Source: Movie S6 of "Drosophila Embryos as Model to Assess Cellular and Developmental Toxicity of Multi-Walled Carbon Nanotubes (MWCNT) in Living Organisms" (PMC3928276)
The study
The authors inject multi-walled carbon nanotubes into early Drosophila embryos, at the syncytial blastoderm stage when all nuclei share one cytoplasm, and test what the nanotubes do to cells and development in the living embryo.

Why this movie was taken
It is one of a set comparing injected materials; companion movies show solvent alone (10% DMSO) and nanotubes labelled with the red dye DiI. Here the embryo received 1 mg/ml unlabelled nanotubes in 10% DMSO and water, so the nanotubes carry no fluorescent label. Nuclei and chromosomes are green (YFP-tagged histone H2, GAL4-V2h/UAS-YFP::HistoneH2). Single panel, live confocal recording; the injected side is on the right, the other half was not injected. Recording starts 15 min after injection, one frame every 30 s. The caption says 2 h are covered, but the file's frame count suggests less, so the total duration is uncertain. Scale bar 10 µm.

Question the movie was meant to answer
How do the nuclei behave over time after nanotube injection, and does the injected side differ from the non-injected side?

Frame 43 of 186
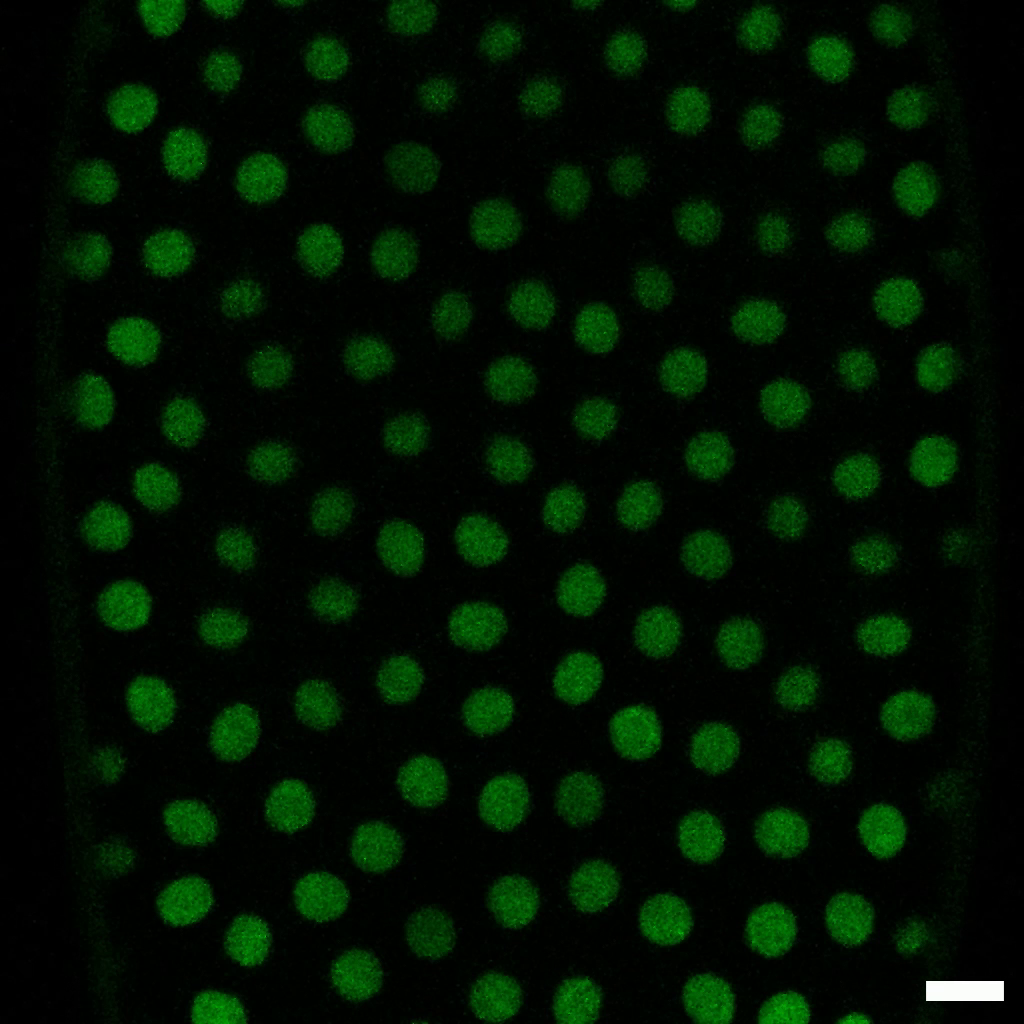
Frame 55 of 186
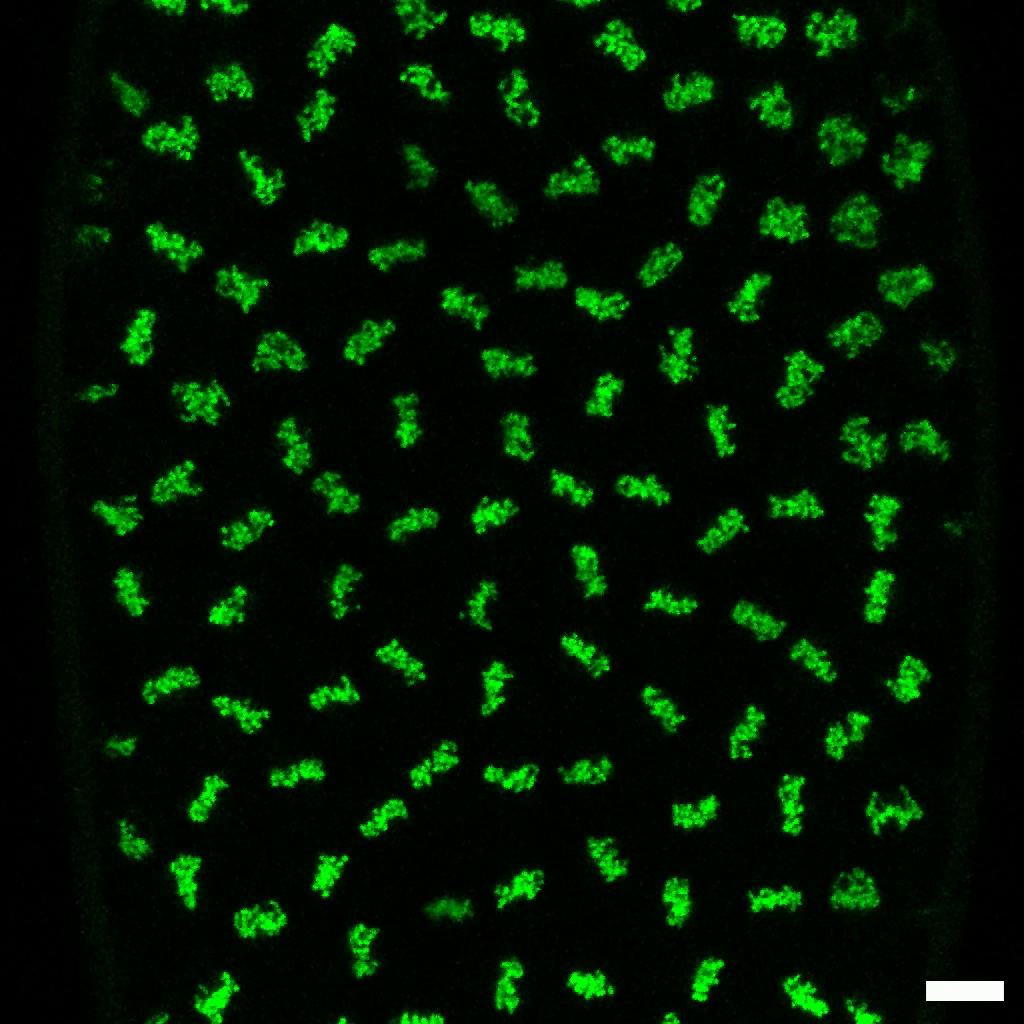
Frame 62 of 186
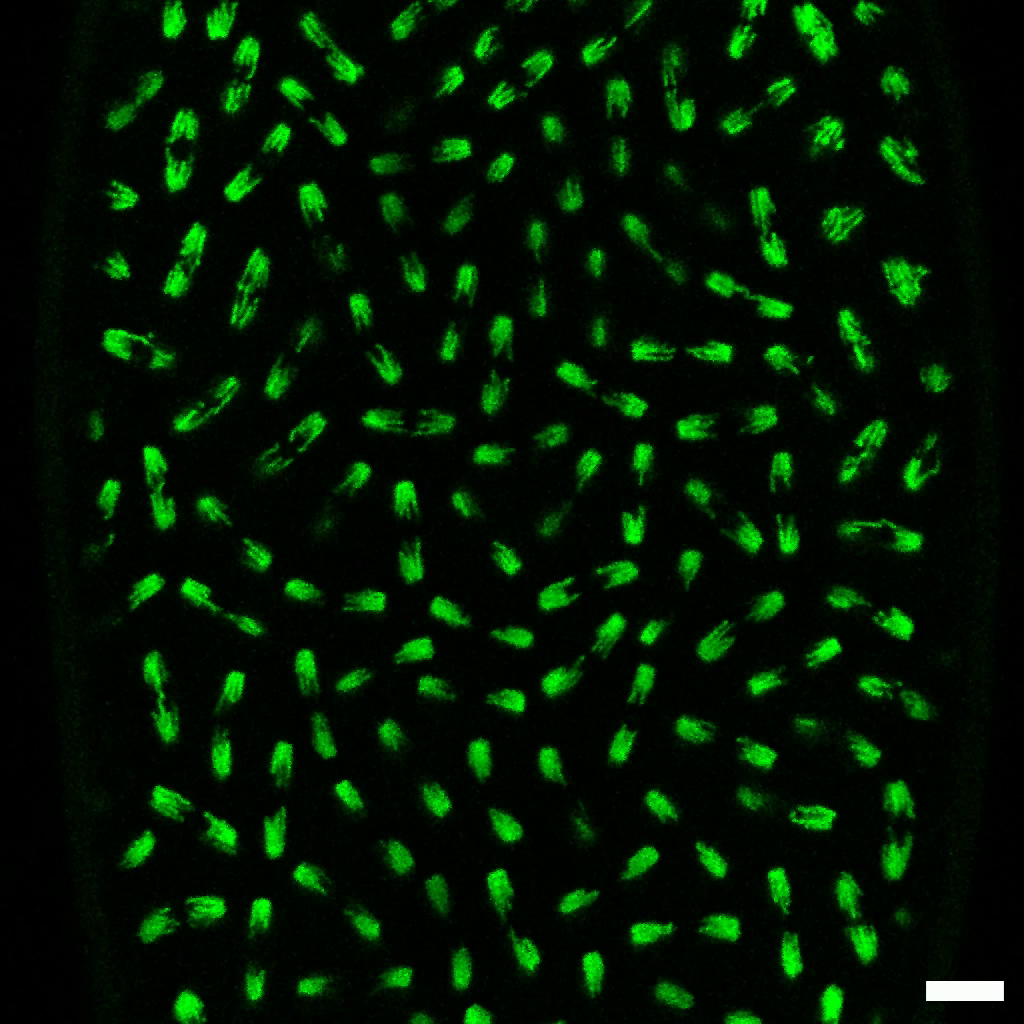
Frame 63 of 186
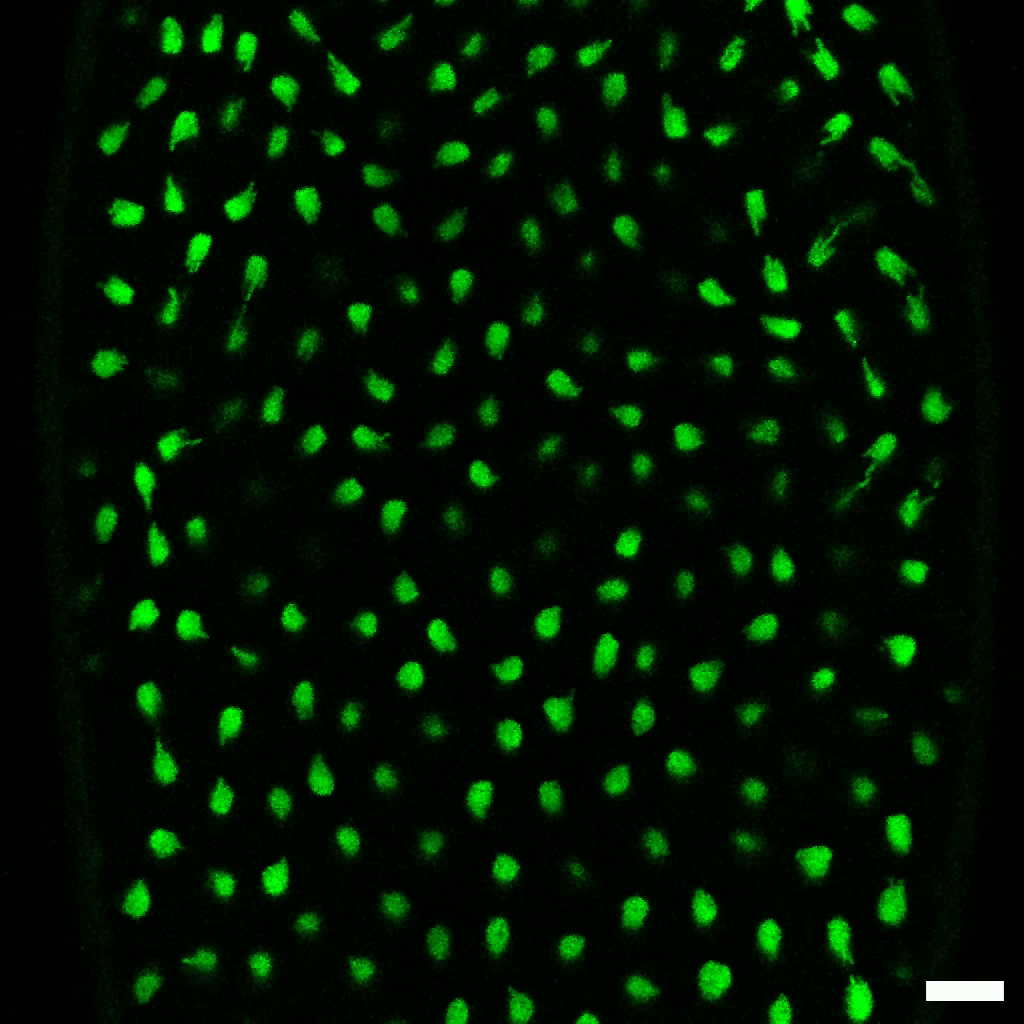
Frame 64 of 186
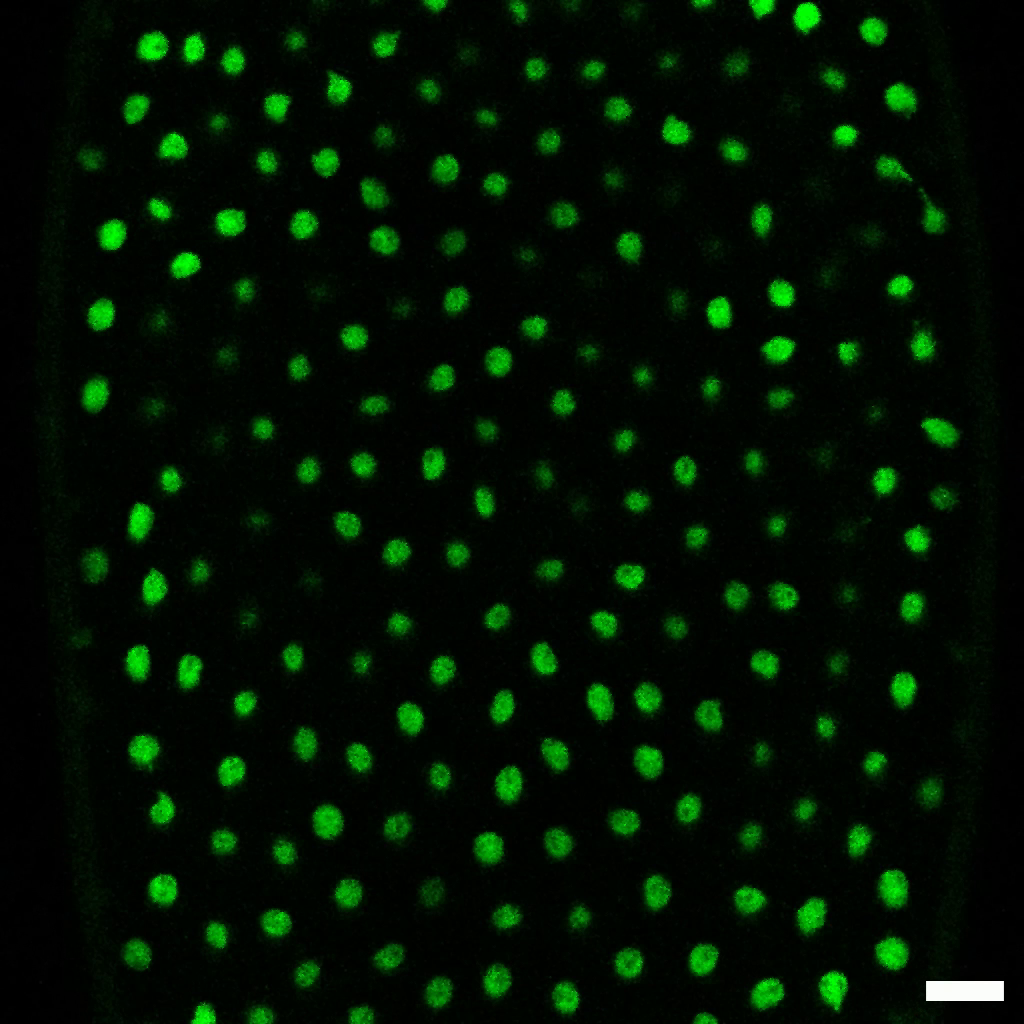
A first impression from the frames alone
Dim nuclei recur at the same fixed places in successive cycles, although the nuclei themselves are replaced and moved. Seen: in frames 43-53, 72-89 and again in cycle 14, whichever nuclei occupy these spots have weaker H2-YFP than their neighbours. Between these stages the nuclei divide and the array flows several micrometres and back. In the close-ups (frames 43, 48, 53, 72-84) the dim nucleus on the injected side of the midline is nearly full sized and roundly outlined, and it still condenses. A nucleus lying deep should instead look small and blurred. Inference: something stationary relative to the eggshell attenuates light there, or the cortex has fixed dimples. This weakens the notes' reading that these dim nuclei lie below focus. Multi-walled nanotubes absorb light strongly, so aggregates near the surface could show as negative contrast, but debris on the eggshell or in the oil or optics is simpler, and two of the spots are on the non-injected half.

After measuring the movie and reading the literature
Fixed dark patches dim whichever nuclei pass
In three fly-embryo movies, with and without nanotubes, small patches fixed in the picture make nuclei there look dimmer, most likely because something unseen between embryo and lens blocks or bends some of the light.

No transmitted light or z-stack exists for these movies, so what causes the dim patches is untested; what follows shows where and when they occur.

The observation holds. In cycle 13 of the nanotube movie, 3 of 115 central nuclei are dimmer than 0.75 of their neighbours, two left of centre and one right. In cycle 14 new nuclei at all 3 places are dim again, and in cycle 12 at 2 of 2 testable; elsewhere 12 of 112 and 12 of 62 places pass the same cut. Whole brightness maps agree between cycles 12, 13 and 14 (r=0.46-0.61; shifted maps about -0.03). Cycle 11 did not correlate, but coverage is poor.

Dimness goes with place, not nucleus. In cycles 13 and 14 the same tracked nucleus changes brightness along a map made from other cycles; in cycle 12 a flipped map does equally well, so that cycle is not specific.

Depth is the main rival. With a threshold set by each nucleus's own peak, nuclei at the three places keep 0.94-1.06 of their neighbours' radius in every cycle, while early-interphase dim nuclei elsewhere measure 0.92 (n=93). That gap is modest, so a slight dent is not excluded. An earlier area measure showed smaller nuclei at some spots, but its threshold shrinks dim nuclei. For a shadow: at the top-left patch shading crosses single nuclei in cycle 13, and at the bottom-left patch condensed chromosomes are dimmed to 0.52-0.66. The right patch is less consistent, at 0.86-0.92 in most cycle 12 mitotic frames.

Nanotubes are not needed. The solvent-only embryo has more dim nuclei (9 of 131), recurring at 5 of 7 and 9 of 9 testable places. The DiI-nanotube embryo is weaker, 2 of 4 and 5 of 6. Its dark map does not follow red signal, but a planted-spot control shows that this test would miss one or two coincident spots. Patches lie elsewhere in each embryo, against a shared lens or scanner pattern.

The best account is ordinary: something on the eggshell or in the mounting layer blocks or bends light. The Methods place embryos ventral side down on a glue-coated coverslip; imaging through the glue is inferred. This rests on three embryos.

The source paper neither reports nor plots it. The nearest opened paper describes shadows cast by absorbing material in light-sheet images. What remains is a caution: do not compare H2-YFP brightness between embryo halves without correcting for fixed shading. Division times do not depend on it.

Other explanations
1. Fixed cortical dimple or dent, nuclei slightly out of focus: 12%. For: stationary; nuclei by the strongest S5 patch look small and distorted; small thresholded areas. Against: own-half-maximum radius normal at A, B and C in all three cycles (0.94-1.06) versus 0.92 in the depth control; half-shaded nuclei; steady mitotic dimming at B.
2. Nanotube aggregates near the surface: 3%. For: nanotubes absorb light (established knowledge); C is just on the injected side. Against: the solvent-only movie has 9 dim nuclei in 131 versus 3 in 115 in S6; 2 of 3 S6 spots are on the uninjected side. Neutral: dark map and red signal in S7 do not correlate (r=-0.03, null sd 0.07; -0.06 with a slightly different red map). The positive control shows this test is weak: planting 1, 3 or 5 dark spots on the reddest sites gives only -0.08, -0.14, -0.18, so one or two coincident spots would be missed.
3. Dim lineages or bleached nuclei: 1%. Against: dimness stays with the place across cycles and varies within a tracked nucleus.
4. Shared lens, scanner or detector shading: 1%. Against: S6 maps do not match S5 or S7.
5. Segmentation or display artefact: 1%. Spots are visible in raw frames; no saturation in the c12-c14 interphase frames sampled.

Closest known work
PMC6168557 (opened by keyword), nearest: absorbing, non-fluorescent material casts shadows in fluorescence images and may be misread as weaker signal. Same: unseen material lowering real fluorescence. Differs: light sheet, pigment within the sample, no nuclei moving through the shadow. Left as new: only this instance, nothing in principle.
PMC8641897 (opened by keyword): nuclei move out and partly back after mitosis in cycles 11-14. Same: the flow that carries nuclei over the spots. Differs: nothing on dim spots.
PMC5472168 (search listing only): BaSiC corrects fixed shading in time-lapse images; not opened.
No paper on fixed dim spots in syncytial embryos in 6 searches.

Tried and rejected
Spots picked by map minimum in the middle cycle: 9 of 12 (S6), 6 of 12 (S5), 6 of 8 (S7) recur in both other windows, but most sit on gaps and blurred nuclear edges and 21-57% of background points pass the same threshold, so replaced by the nucleus-centred counts of a check. Neighbour-threshold area: biased against dim nuclei, replaced by own-half-maximum radius. Its earlier depth contrast (0.74-0.76 versus 0.92-1.00) is therefore not relied on. Also against it: early c12 spot area 1.63 from 9 observations is implausible. Edge sharpness: noise-limited. c11: too sparse. First S7 tracking failed on an empty frame; untracked held-out r 0.53-0.64.

